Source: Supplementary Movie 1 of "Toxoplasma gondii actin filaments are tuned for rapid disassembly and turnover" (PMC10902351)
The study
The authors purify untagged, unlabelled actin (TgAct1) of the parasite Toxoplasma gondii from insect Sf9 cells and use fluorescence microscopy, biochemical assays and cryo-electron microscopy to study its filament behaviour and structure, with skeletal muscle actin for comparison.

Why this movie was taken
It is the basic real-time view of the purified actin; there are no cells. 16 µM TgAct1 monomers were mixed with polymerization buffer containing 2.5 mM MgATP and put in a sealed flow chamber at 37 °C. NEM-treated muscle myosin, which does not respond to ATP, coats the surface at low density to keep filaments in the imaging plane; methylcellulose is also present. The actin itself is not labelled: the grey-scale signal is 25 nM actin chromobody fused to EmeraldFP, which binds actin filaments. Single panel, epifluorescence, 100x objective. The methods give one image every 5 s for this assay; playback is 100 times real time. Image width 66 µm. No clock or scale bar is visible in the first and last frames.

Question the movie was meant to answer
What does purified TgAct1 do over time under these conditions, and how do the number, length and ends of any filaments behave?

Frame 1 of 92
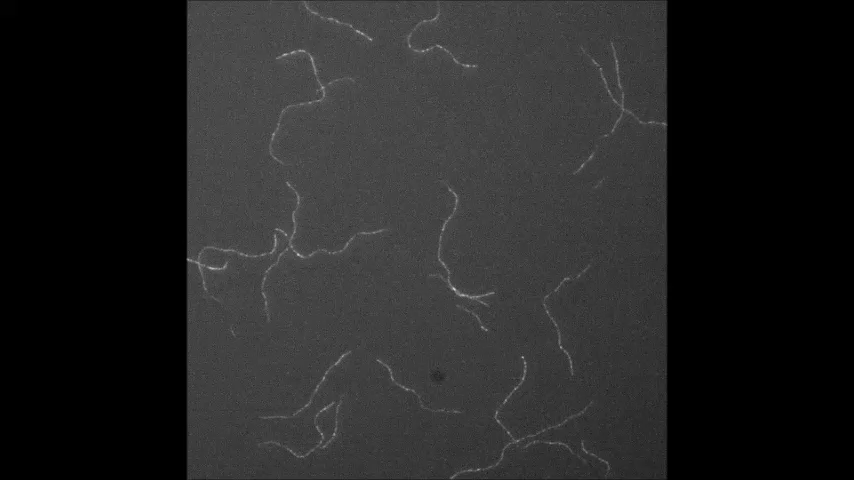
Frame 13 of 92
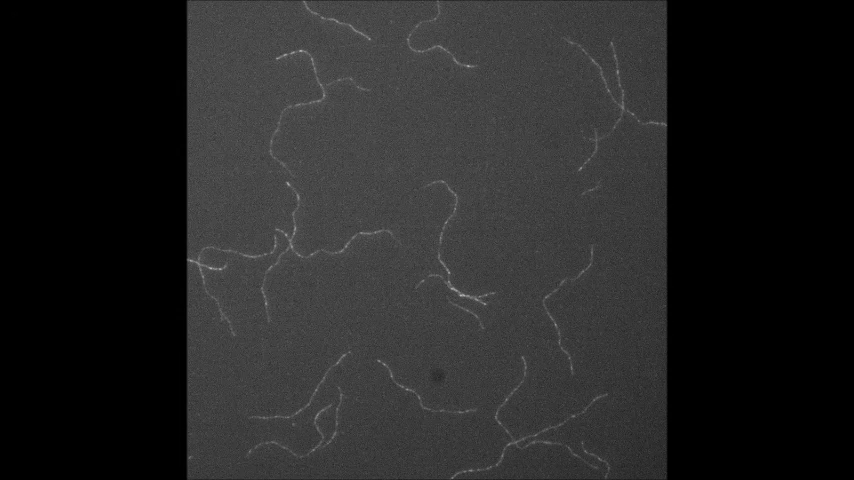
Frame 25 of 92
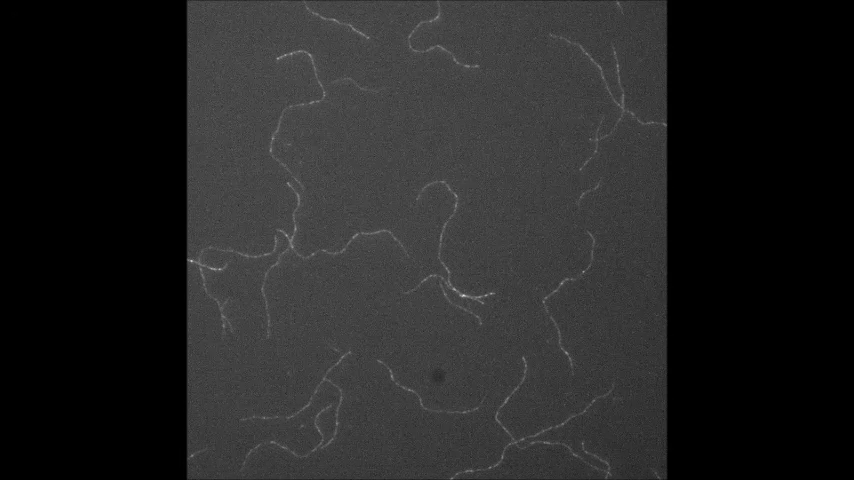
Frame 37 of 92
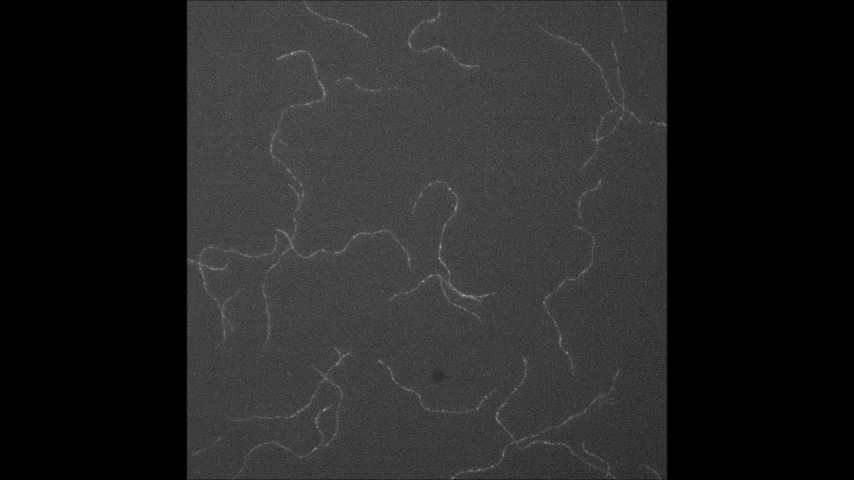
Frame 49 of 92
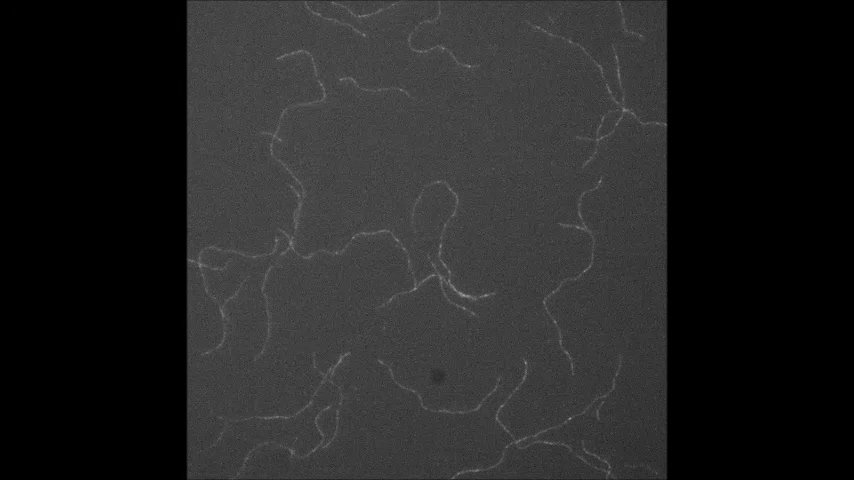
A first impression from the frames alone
A trailing end loses actin in runs separated by a long pause, rather than steadily. In the close-ups this end leaves the neighbour's bend and recedes by roughly 1.5 to 2 µm by about frame 31. It then stays almost in place until about frame 67 to 70, roughly 2 min, and afterwards retreats by up to about 1 µm before stalling again. The opposite end keeps growing throughout. A constant off-rate under constant conditions predicts steady retreat with small fluctuations, so a pause this long suggests a change of end state or a local block. The paused end lies at a small hook in the filament, so a myosin tether may hold or stabilise subunits there. A slowly releasing ADP-Pi stretch or a bound chromobody are other candidates. Pausing pointed ends are known in other actins; a stop-and-go pattern on one TgAct1 filament is the point of interest here.

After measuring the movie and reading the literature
A shrinking actin end that stalls, then restarts
One purified Toxoplasma actin filament loses subunits from its rear end in runs separated by a standstill of about 90 seconds while its front keeps growing; the authors' Methods already say that such pauses occur and were left out of their rates.

What causes the pause cannot be tested here: no movie varies the myosin, light, phosphate or chromobody. What can be tested is whether the pause is real, and it is.

The file holds 61 real images at 5 s, about 300 s. The target's trailing end is hidden by a neighbour until about 75 s. It then retreats at about 4.8 subunits/s, stands still from 130 to 220 s (-0.01 ± 0.25 subunits/s), loses about 1.3 µm in 30 s and stalls again. It stays within 0.25 µm for 90 s, while 200 simulations of steady retreat never exceeded 50 s. The first reader's 2 min is too long. The other end of the same filament grows at 18-20 subunits/s before and during the pause, so the solution did not change, and fixed bright marks rule against sliding.

How common is this? The full sequence, retreat, stall and restart, appears in 2 of 15 trailing ends, and the second is in a crowded spot. Eight of 15 scarcely retreat at all. Seven of 15 depart from a constant rate, but these include H, which I had taken as the steady example, so the simulated noise may be too small and the p values are only a guide. In Movie 2, both trailing ends slow for 30-45 s, never for 90 s.

The suggested myosin tether is not supported by the two indirect tests: the paused tip moves sideways no less than the rest of the filament, and on this filament waiting time does not follow brightness (one of six ends gave p 0.016). Neither test excludes a tether. Light damage fits ends that slow late, but not one that restarts or those static from the start. An inactive pointed-end state, described in another actin by Crevenna and colleagues on surfaces including NEM-myosin, fits equally well.

The source paper knows the behaviour: its Methods state that pauses in pointed-end depolymerisation were excluded from the rates. Fig. 1 shows uneven kymograph edges without comment; Supplementary Figs 2-4 do not plot pauses.

The observation is therefore right, and ordinary. What remains is a caution from one field: counting pauses, trailing ends average about 1.8 subunits/s, below the 6.9-8.3 on the example kymographs. Movie 2's ends, at 5.7-8.6, speak against making this general.

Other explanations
1) Myosin tether at the hook. For: the paused tip is a bright, lasting kymograph segment at a bend (12.7; rest of filament about 6-11). Against: sideways jitter beside the paused tip (0.32 px) is not lower than elsewhere (0.24-0.55 px); on the target, dwell does not follow brightness (rho -0.02, p 0.93); only 1 of 6 ends reached p 0.016, uncorrected. Weak tests; myosin is invisible. Not shown, not excluded.
2) Intrinsic inactive pointed end. For: reported on freely swivelling ends in PMC4375888. Untested here.
3) Light-induced stabilisation. For: B, E, I and P are slower in the second half. Against: the target restarts at 225 s; C, D, J and L are static from the start. Untested.
4) ADP-Pi stretch: about 5%. The trailing end is the oldest part; untested.
5) Dim end leaving focus: about 4%. The paused tip is bright and the lost part does not return to its old place. The apparent 0.5 µm regrowth at 275-290 s is probably poor detection of a dim tip, so the last stall is less secure.
6) Sliding: about 2%. The shape and bright columns stay put.
7) Steady retreat with larger tracking noise than simulated: about 5% for the target, more for the other ends.

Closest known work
PMC10902351 (source, opened): same protein and assay; says pointed-end pauses occur and excludes them.
PMC4375888 (Crevenna 2015, opened) is the nearest other paper: pointed ends mostly inactive with sporadic growth or shrinkage; tethers including NEM-myosin alter pausing; surface and light effects argued against. Same phenomenon and tether; different actin.
PMC5702669 (opened by word search only): no match for pause, pointed, treadmill or NEM.
PMC3181223 (abstract only): ADP-Pi content and filament depolymerisation.
The Plasmodium treadmilling paper cited as reference 22 was not found in the open searches, so it is unchecked.
Left as new: the timing of one pause on TgAct1 and pause-included rates in one field.

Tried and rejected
First edge tracker failed where the target crosses its neighbour; refitted from 75 s. Pause sites are not laterally quieter; dwell does not follow brightness on the target. Light damage judged from late slowing: mixed. H as a steady control was dropped after it failed the constant-rate null. A general claim of stop-and-go across the field was dropped: 2 of 15. Movie 2 rates are rough: threshold tracking with one brightness jump at about 120 s.

